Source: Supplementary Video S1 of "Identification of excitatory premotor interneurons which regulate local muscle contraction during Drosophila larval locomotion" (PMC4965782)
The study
The authors look for interneurons of the ventral nerve cord that may take part in larval crawling. They select Gal4 lines that label few neurons, image calcium in the labelled cells, and test candidates by anatomy and light activation. The line used here, CLI1/2-Gal4 (R47E12-Gal4 with Cha3.3-Gal80), labels two neighbouring interneurons, CLI1 and CLI2, per hemisegment in abdominal segments A1-A7, and weakly a few brain cells.

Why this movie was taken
Other calcium recordings used the isolated central nervous system, without muscles. This one shows a dissected larva, so labelled neurons and body can be viewed together. The supplement labels it CLIs>GCaMP6f; GCaMP6f reports calcium by a change in fluorescence. Single greyscale panel, without labels, clock or scale bar. Whether the grey scale is inverted, the orientation, and the frame interval are not stated for this movie.

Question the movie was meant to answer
Does the calcium signal in these neurons change over time, where, and how does any change relate to movement of the body wall?

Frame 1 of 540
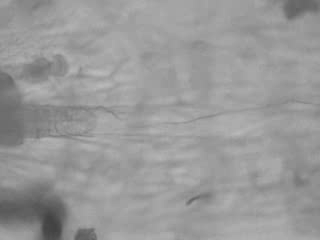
This dissected larva keeps its nerve cord connected to the body wall, so central activity can still drive muscle. The elongated, round-ended structure next to the dark mass is probably the ventral nerve cord, with fine tracheal branches over it. Thin strands beyond its tip are probably segmental nerves, although the long wavy one could be a trachea. If so, the rounded end is posterior and the tail lies beyond it. The faintly striated sheet around it is body wall, with probable muscle fibres.

In crawling larvae, motor neurons contract the segmental muscles in sequence: tail to head for forward crawling, head to tail for backward. Segmental interneurons shape the timing of these waves, while sensory feedback probably speeds them: isolated cords make waves with similar phase delays, but about ten times slower [PMC4637366]. Here the candidates are CLI1 and CLI2, in each hemisegment of A1-A7. Calcium entering during their activity would change GCaMP6f fluorescence, so the test is whether their signal travels along the cord, and whether it leads, accompanies or follows body wall movement.

Faint bright flecks lie inside the posterior cord on both sides of its midline. They could be labelled CLI neurites or only gaps between tracheal branches. No segment is obviously contracted, but one frame cannot show whether the larva is at rest or already preparing a wave, and with the greyscale polarity unstated, brightness alone says nothing yet about calcium.

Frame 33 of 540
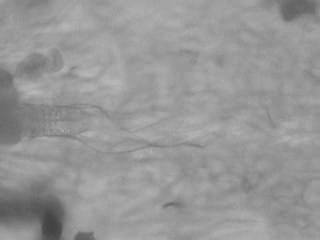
The larva has begun a wave of body-wall contraction, which starts in the region farthest beyond the cord tip and advances toward the cord. The distant end of the long wavy strand bends inward first, far body-wall landmarks are then pulled toward the cord, and a dark hooked structure nearer the cord follows mainly at the end. If the cord tip points tailward, as I inferred, this is the tail-to-head order of forward crawling. Longitudinal muscles are probably shortening segment by segment under motor neuron drive, and the strands beyond the tip buckle passively as their attachments approach.

Within the cord, bright spots become clearer on both sides of the midline, and the brightest place shifts headward. Flecks in the cord tip weaken while spots one step headward peak around frame 22, slightly before the far wall moves fastest, and spots headward of those are brightening by the end. Their bilateral, stepwise pattern suits segmental CLI neurons gaining calcium in order from the tail, with brighter meaning more. The cord also shifts, so refocusing could contribute, and one sequence cannot settle it.

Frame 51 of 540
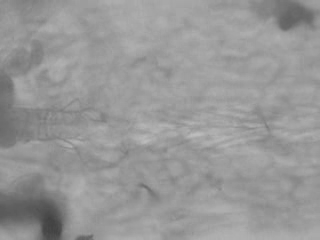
The contraction wave has moved on headward, if the cord tip does point to the tail, and the segments behind it are relengthening. Body wall beyond the cord tip keeps sliding toward the cord, carrying the hooked structure with it, and the tissue clumps beside the cord join mainly late. Meanwhile the far oblique strand stops advancing, then drifts back, so the distance between it and the hook grows. Fine fibres fanning out there become straight, probably muscle or nerve pulled taut as the rear relaxes while tissue ahead still shortens. Nearer the cord, the wavy strand and lateral branches fold into loops, as slack nerves or tracheae would.

In the cord, the bright signal completes another headward step: the earlier spots weaken while a pair of positions farther from the tip peaks around frames 37-43, nearly together on the two sides. It then fades, leaving faint transverse bands. Calcium moving through successive CLI segments while contraction crosses the visible wall would fit. The spots weaken and brighten at fixed places in the cord rather than sliding with the wall behind it, so moving wall texture is a poor explanation, although refocusing remains possible for this one wave.

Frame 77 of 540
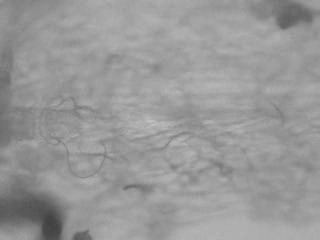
The contraction wave has probably now passed the level of the cord and is running out headward, while the tail-side segments relengthen. The movement is staggered: the hooked structure slides headward early, then stalls and swings flatter, while the tissue clumps beside the cord keep moving until they are nearly out of view. The far oblique strand drifts slowly tailward throughout. This order, with rear tissue released while front tissue is still pulled, supports a travelling wave over one whole-body twitch, and still suits forward crawling if the cord tip points to the tail.

The cord itself is drawn slightly headward, and the slack wavy strand beside it, a nerve or trachea, curls into a wide open loop as its attachments come closer.

No CLI spots rebrighten in the cord. The faint transverse bands mostly shift with it, and strands crossing its surface sharpen, so focus is changing too. Low CLI calcium after the wave would fit, but the most anterior segments are hidden or out of view, so continued activity there cannot be excluded.

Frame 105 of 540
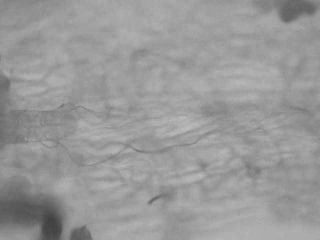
The body wall is relengthening as the contraction wave leaves, and the pull toward the head is being released. The hooked structure hardly moves at first, then slides tailward at increasing speed, and the far oblique strand travels a similar distance the same way. Because the two move nearly together, most of the new lengthening probably lies between them and the cord, in segments that shortened later. Muscle relaxation and elastic recoil of the stretched body wall could drive this, although contraction beginning nearer the tail, out of view, could also pull.

The cord moves far less than the wall. The slack strand beside it therefore uncoils from its loop into a long shallow wave as its attachments separate, passive behaviour that suits either a nerve or a trachea.

Small bright spots are visible again in the cord, especially along its edges, by the end. CLI neurites may be regaining calcium before another wave, but the cord's outline and texture sharpen too and overlying strands slide off, so refocusing explains this equally well.

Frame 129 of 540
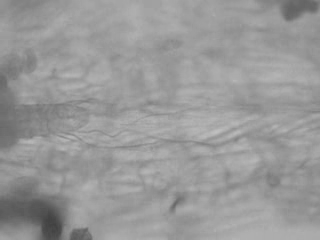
The wall beside the cord is now sliding tailward, so the release has reached tissue farther headward, consistent with the most anterior contracted segments relaxing last. Clumps pulled out of view come back, and a small upright landmark beside the cord travels about twice as far as the hook, fastest mid-interval and then slowing. The gap between that landmark and the hook therefore shrinks: relengthening has moved ahead of the landmark, while the stretch behind it shortens, probably because wall stretched by the anterior contraction recoils elastically. Renewed muscle contraction there is possible, but I see no new wave arriving from the tail.

The cord follows by a smaller distance, and the slack strand beside it straightens further as the hook swings back toward a steeper angle.

The spots along the cord edges fade early, and no paired row replaces them. This weakens my suggestion that CLI calcium was rising before another wave. Later bright flecks near the tip lie among overlying strands that are changing focus, so they are poor evidence of activity.

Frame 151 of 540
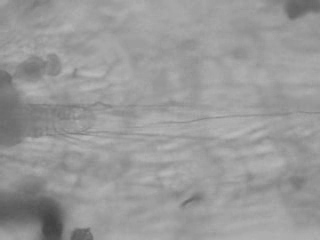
The body wall is still returning tailward, now almost as one sheet. The clumps and upright landmark beside the cord move about as far as a rounded spot well beyond the tip, slowing near the end, so little length changes between them. Release is therefore probably occurring farther headward, while wall nearer the tail, out of view, takes up the slide by elastic recoil or an early new contraction. The hook moves less and swings flatter, its midline end leading, which suggests that lateral wall lags.

The cord tip shifts tailward much less than the wall, so the wavy strands beyond it are drawn nearly straight. This supports their role as slack tethers, nerves or tracheae, whose folds record how close their attachments are.

Bright flecks gather inside the cord tip toward the end. Calcium rising in posterior CLI neurites before another tail-to-head wave would fit, but the transverse bands sharpen simultaneously, so refocusing remains a strong alternative.

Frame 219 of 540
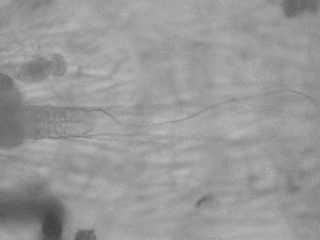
The larva is starting a second contraction wave from the tail side, provided the cord tip points tailward. The body wall first finishes sliding tailward, fast and then slowing to a halt around frame 180. Wall farthest beyond the tip then reverses clearly and creeps headward, while the hook stays almost still and has barely begun to return at the end. The stretch between them shortens, so this is probably active longitudinal muscle shortening rather than the whole sheet shifting, and it repeats the order that opened the first wave. The long strand, nearly straight at first, bows and bends sharply at its far end, as a slack nerve or trachea would when its distant attachment approaches.

In the posterior cord, the tip flecks stay bright on both sides until about frame 170, then fade, while spots one step headward strengthen toward the end. That headward handover repeats the opening of the first wave, and it happens while the cord beside them hardly moves. Posterior CLI calcium could therefore start in the last segments before the visible wall shortens, perhaps with contraction nearer the tail, out of view. Dark cord texture also sharpens throughout, so focus is improving, but it sharpens at both places together, which does not explain one fading as the other brightens.

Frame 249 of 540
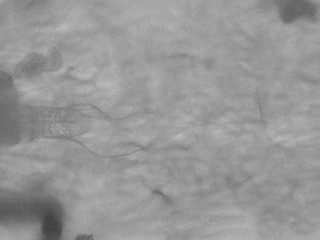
The second contraction wave has travelled headward, if the cord tip points tailward. Wall farthest beyond the tip keeps moving toward the cord while the hook only rotates upright. The hook then accelerates headward, tilting over the other way, and the clumps beside the cord shift only slightly, at the end. The main shortening therefore moves from the tail side of the hook to the stretch between hook and cord, as expected if motor neurons recruit successive segments. Strands beyond the tip slacken in turn: the long one breaks into out-of-focus pieces as it folds, and another bows into a loop.

In the posterior cord, the bright signal also moves headward. Spots one step from the tip peak on both sides around frame 228, just before the far wall moves fastest, while the cord hardly moves and the hook has not yet advanced. They then weaken as spots farther headward brighten toward the end. This is the same order, in the same places, as in the first wave, so CLI calcium probably spreads from tail-side to head-side segments as the contraction does. Vertical refocusing could still add to it, but the dark cord texture sharpens at these places together, not in sequence.

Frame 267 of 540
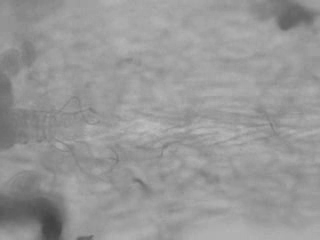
The second wave is passing the cord and running out headward, while segments nearer the tail begin to relengthen. The hook keeps moving headward, but the far oblique strand pauses and then drifts tailward. The fibres between them are drawn into straight, fanned lines, as in the first wave, probably muscle or nerve pulled taut as the rear relaxes. The clumps beside the cord speed up only late, fitting recruitment of more anterior segments. A dark wall landmark across the midline moves over twice as far as the hook, so the pull is either uneven between sides or differs between tissue layers.

The strands at the cord tip fold into tight loops as their attachments approach, passive slack again.

In the cord, the more headward spots reach their peak on both sides around frames 252-259, while the wall level with the cord tip is being pulled fastest, and those nearer the tip have already weakened. The headward spots then fade too, leaving transverse bands. CLI calcium crossing these segments and falling behind the wave would fit, and it now repeats across two waves. The late bright patch at the cord edge sits among folding strands, so it is poor evidence of calcium.

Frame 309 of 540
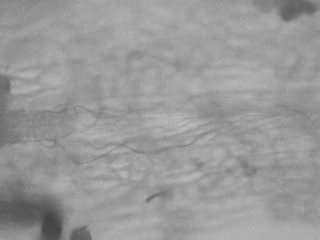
The second contraction wave is running out headward of the cord, if the cord tip points tailward, and relengthening follows behind it in order. Clumps beside the cord keep sliding headward until they are nearly out of view, while the hook slows, stalls lying flatter, and then returns tailward with increasing speed. The far oblique strand drifts tailward throughout and also speeds up late. Tissue between clumps and hook therefore lengthens while more anterior segments probably still shorten, repeating the first wave's sequence. Relaxation and elastic recoil probably drive the return, although contraction nearer the tail, out of view, could help.

The slack strand first opens into a broad loop, then unfolds quickly into a long wave as its attachments separate. The cord itself is still drawn slightly headward, opposite to the returning wall, so it is tethered separately.

No paired CLI spots reappear in the cord; only transverse bands remain, blurring at the end. Low posterior CLI calcium after the wave would fit, but defocus could hide a weak signal, and the anterior segments stay hidden.

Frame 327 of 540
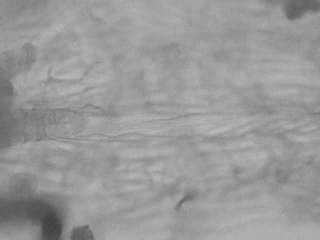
The contracted wall beside the cord is being released tailward, so relengthening has reached the more anterior segments, as it did after the first wave. Clumps that had been pulled out of view return, and the upright landmark beside the cord travels about one and a half times as far as the hook. The movement slows midway, then resumes. Because that landmark gains on the hook, the wall between them shortens while tissue farther headward lengthens. Elastic recoil could explain this without new muscle activity, and I see no wave arriving from the tail: the rounded spot beyond the hook is still moving tailward.

The slack strands unfold mostly early and are nearly straight before the wall stops, so they were probably tethered to wall that moved away from the cord, which itself follows only slightly.

In the cord, transverse bands sharpen with pale patches between them near the tip. No distinct paired CLI spots appear. Returning focus explains this at least as well as rising calcium, so low posterior CLI activity between waves remains plausible but unproven.

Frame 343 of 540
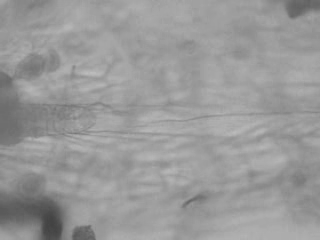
The larva is finishing recovery from its second wave, with body wall recoiling tailward quickly at first and then creeping. After the early slide, the upright landmark beside the cord and the rounded spot beyond the hook move almost together. Relengthening has therefore largely finished between them, and release continues headward of the landmark. The hook nearly stops but swings flatter, as after the first wave, suggesting lateral wall lags again. No headward reversal announces a third wave, although earlier contraction nearer the tail, out of view, could help pull the wall.

The cord tip follows by less than the adjacent wall, and the long strand beyond it is drawn almost straight, so this slack tether is nearly used up.

Bright flecks reappear within the cord tip on both sides of the midline, in the same places as after the first wave. There they came first in a headward sequence that preceded the second contraction, so posterior CLIs may again be gaining calcium as the first step of the next wave. Against this, they appear just as the tip's outline sharpens, so returning focus could account for their first appearance.

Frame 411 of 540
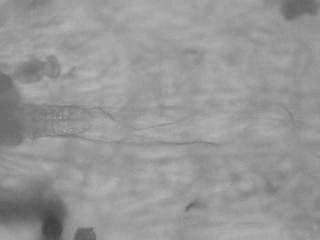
The larva is starting a third contraction wave from the tail side, if the cord tip points tailward. The wall first finishes recoiling tailward and nearly stops. Two dark wall landmarks beyond the hook then reverse and accelerate headward, while the hook drifts back slightly, stalls and tilts. The clumps beside the cord hardly move. The stretch between hook and landmarks therefore shortens most, suggesting local muscle contraction rather than a shift of the whole sheet. The long strand bows, then bends sharply at its far end as its slack returns.

In the posterior cord, the tip flecks fade and paired spots one step headward strengthen, standing out on both sides around frame 407, while the wall beside the cord is almost still. For the third time the signal sits at this place as tail-side shortening gathers speed, and for the second time I see it arrive from the tip. CLI calcium passing headward between segments is now the likeliest reading. The tip signal brightens before the visible far wall reverses, and the next spots peak just before that wall moves fastest. Because I cannot match each cord position to the segment it serves, this does not prove that calcium leads its own segment's contraction.

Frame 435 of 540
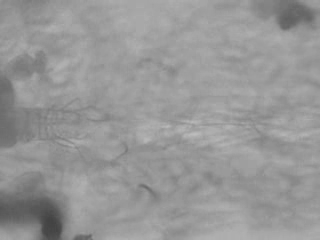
The third contraction wave has travelled headward from the tail side, if the cord tip points tailward, and the rear segments are starting to let go. The hook now advances steadily and tips over, while the far oblique strand moves headward with it at first, then stalls and drifts slightly back. Tissue between them therefore lengthens, and its fibres again straighten into a taut fan. The clumps beside the cord hardly move until late, as expected if motor neurons recruit those segments after the ones behind. The long strand bows, kinks and folds into a loop as passive slack.

In the posterior cord, the paired spots that were bright at the start weaken, spots a little headward brighten around frame 420, and on one side a still more headward position peaks near frame 433. Transverse bands stay sharp meanwhile, so general blur cannot explain the loss at one place and gain at the next. This is the third headward sequence, so CLI calcium probably travels with the contraction from tail to head. The late bright streak lies along a strand at the cord's edge, so it is poor evidence of calcium.

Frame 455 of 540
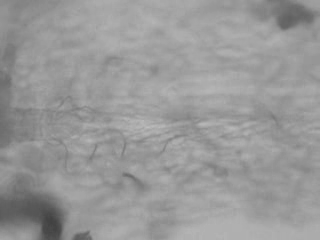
The third wave is passing the cord and running out headward, if the cord tip points tailward, while relengthening spreads behind it. Clumps beside the cord slide headward quickly, then slow as they near the edge of view. The hook advances well under half as far, and the far oblique strand drifts tailward. The wall therefore lengthens both between clumps and hook and between hook and strand, while more anterior segments probably still shorten. The taut fibre fan now reaches almost to the cord tip, as expected if relaxation follows the contraction headward. Slack strands near the tip fold into upright arcs.

In the posterior cord, a faint beaded pattern persists between the transverse bands during the fast slide, at the most headward of the places that had brightened. It then disappears, as expected if CLI calcium falls once the wave has passed these segments, but the bands blur too, so this last loss cannot be assigned to calcium alone. Any further headward spread would enter the part of the cord where dark bands and the overlying mass hide it. The bright streak beside the cord proves to be a gap inside a strand loop, and vanishes as the loop deforms.

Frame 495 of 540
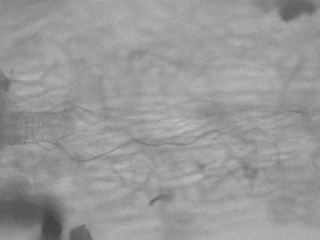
The third contraction wave is running out headward, if the cord tip points tailward, and the segments behind it are relengthening. The clumps beside the cord are pulled almost out of view, while the hook stalls, lying flatter, then returns tailward with increasing speed. The hook, the far oblique strand and the rounded spot travel similar distances, so most new lengthening lies headward of them, in segments that shortened later. Relaxation and elastic recoil would suffice, as after the first two waves. The three contractions crossed the middle of the visible wall roughly 210 and then 175 frames apart. This is a fairly regular rhythm, but with sensory nerves probably still connected, central timing and feedback cannot be separated.

The long strand opens from disconnected arcs into a shallow wave as its attachments separate, confirming that its breaks were folds out of focus. The cord itself ends slightly headward, opposite to the returning wall.

In the posterior cord, transverse bands blur, then sharpen into a faint grid, but no distinct paired CLI spots return. Low calcium after the wave fits again, though refocusing could produce the grid, and anterior CLI segments remain hidden.

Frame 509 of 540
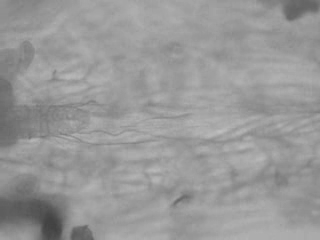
The release after the third wave has reached segments beside the cord, as it did after the first two. Clumps pulled out of view return, and the upright landmark beside the cord slides tailward at a fairly steady pace, about twice as far as the hook and somewhat farther than the rounded spot. The most new lengthening therefore lies headward of the landmark, probably where the last segments to contract are relaxing, while wall behind it shortens slightly, probably by elastic recoil. The hook steepens, then flattens, and I see no headward reversal announcing a fourth wave.

The cord follows the wall by less than half the landmark's distance, and the slack strands beyond it are drawn nearly straight.

Bright flecks reappear within the cord tip late on, on both sides, for the third time during this recovery phase. After the two earlier recoveries, this tip signal came first in the headward sequence. Posterior CLIs may therefore be turning on again with tail-side contraction out of view, which would also help pull the wall tailward. They emerge as the tip outline sharpens, however, so recoil returning the cord to focus must contribute or could explain their first appearance.

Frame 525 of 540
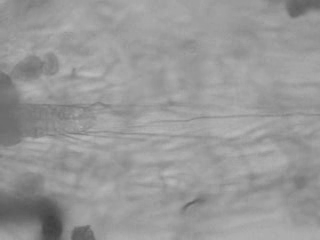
The larva is completing recovery from its third wave, and the wall is again recoiling tailward almost as one sheet, if the cord tip points tailward. The upright landmark beside the cord and the rounded spot beyond the hook move about equally far, so relengthening between them is largely finished and any remaining release lies headward. The landmark moves quickly at first and then creeps, as expected when the last contracted segments relax and elastic recoil runs down. The hook moves roughly half as far, again suggesting that lateral wall lags. No part of the visible wall reverses headward, so a fourth wave has not started here.

The cord tip follows only about a third as far, and the wavy strands beyond it are pulled nearly straight: their slack is almost used up.

Bright flecks in the cord tip strengthen on both sides of the midline, in the same places as in the earlier recoveries. No spots brighten one step headward yet. That is the pattern expected if posterior CLI calcium rises first and the next step has not begun, although the surrounding texture sharpens too, so focus also contributes.

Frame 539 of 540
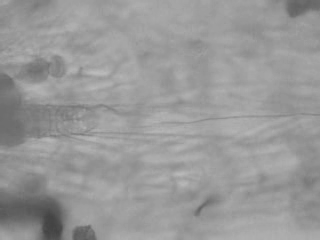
The larva is still recovering from its third wave, and the lateral wall is now catching up. The hook moves tailward steadily and steepens, travelling roughly one and a half times as far as the upright landmark beside the cord, which slows after an early slide. The rounded spot moves about as far as the landmark. This supports the lag I suggested: lateral wall probably recoils later than wall near the midline, though local muscle pull is possible. No wall reverses headward, so the movie ends before a fourth wave is visible.

The cord tip shifts only slightly, while the long strand's remaining kink flattens as its slack is drawn out.

The flecks in the cord tip remain bright on both sides, while curved lines and bands around them sharpen, so refocusing still contributes. Across three waves, bright spots stepped from the tip-side to the head-side of the posterior cord as contraction crossed the wall, at the same places and on both sides. CLI calcium therefore probably travels with the contraction, tail to head. Whether it leads the contraction of its own segment remains unanswered, because cord positions and wall segments cannot be matched here.

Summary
This dissected larva keeps its cord connected to the body wall, so its motor circuits can still drive muscle. In crawling larvae, motor neurons contract the segments in sequence, and segmental interneurons help time the wave. Here the body wall produced three contraction waves, tail to head if the cord's rounded tip points tailward. Fast shortening began far beyond the cord tip and crossed the visible wall in about 25 frames each time (roughly frames 28-53, 235-265 and 412-440), then ran out headward while segments behind relengthened. The wall then recoiled tailward (mainly 90-150, 300-340 and 480-525), probably through relaxation and elasticity, perhaps helped by contraction nearer the tail, out of view, and the movie ends in the third recovery. Slack strands, nerves or tracheae, folded and straightened passively, while the cord moved less than the wall. In the posterior cord, faint bright spots on both sides of the midline, probably CLI neurites, brightened in a headward sequence with each wave.

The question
The calcium signal probably does change over time, and it moves along the cord in the same direction as the contraction. Flecks in the cord tip were bright first (already at the start, then around 145-170 and 345-360). Spots one step headward peaked around 22, 228 and 407, just before the far visible wall moved fastest, and more headward spots around 40, 256 and 433 (the last clear on one side only), when the wall near the cord was being pulled. The order repeated in every wave at fixed places in the cord, while dark cord texture did not brighten or sharpen in that order, so focus or moving wall texture alone is an unlikely cause. Limits remain: the greyscale polarity is unstated, the signal is weak, focus does change with movement, and the anterior cord is hidden. Cord positions cannot be matched to wall segments, so whether calcium leads or follows local contraction is unanswered.

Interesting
First, the tip flecks appeared while the wall was still recoiling tailward, well before visible shortening. Posterior CLIs may switch on with tail segments contracting out of view, so one wave would start as the last one finishes. The order is fairly clear, but refocusing may contribute to each first appearance, so my confidence is moderate. Imaging the tail muscles together with the cord, with a calcium-insensitive red marker in the same cells, would test it.

Second, all three waves ran the same way, about 210 and then 175 frames apart. A central rhythm, paced by sensory feedback, could explain this, but three cycles are few. Recordings before and after cutting segmental nerves, with motor neuron imaging, would separate the two.

Third, the hook, probably on lateral wall, lagged the wall nearer the midline during recoil, and caught up late in the third recovery (525-539). Lateral muscles may relax later, or tissue layers may slide differently. The lag is clear, its cause uncertain. Muscle calcium imaging with tracked wall markers could separate these.

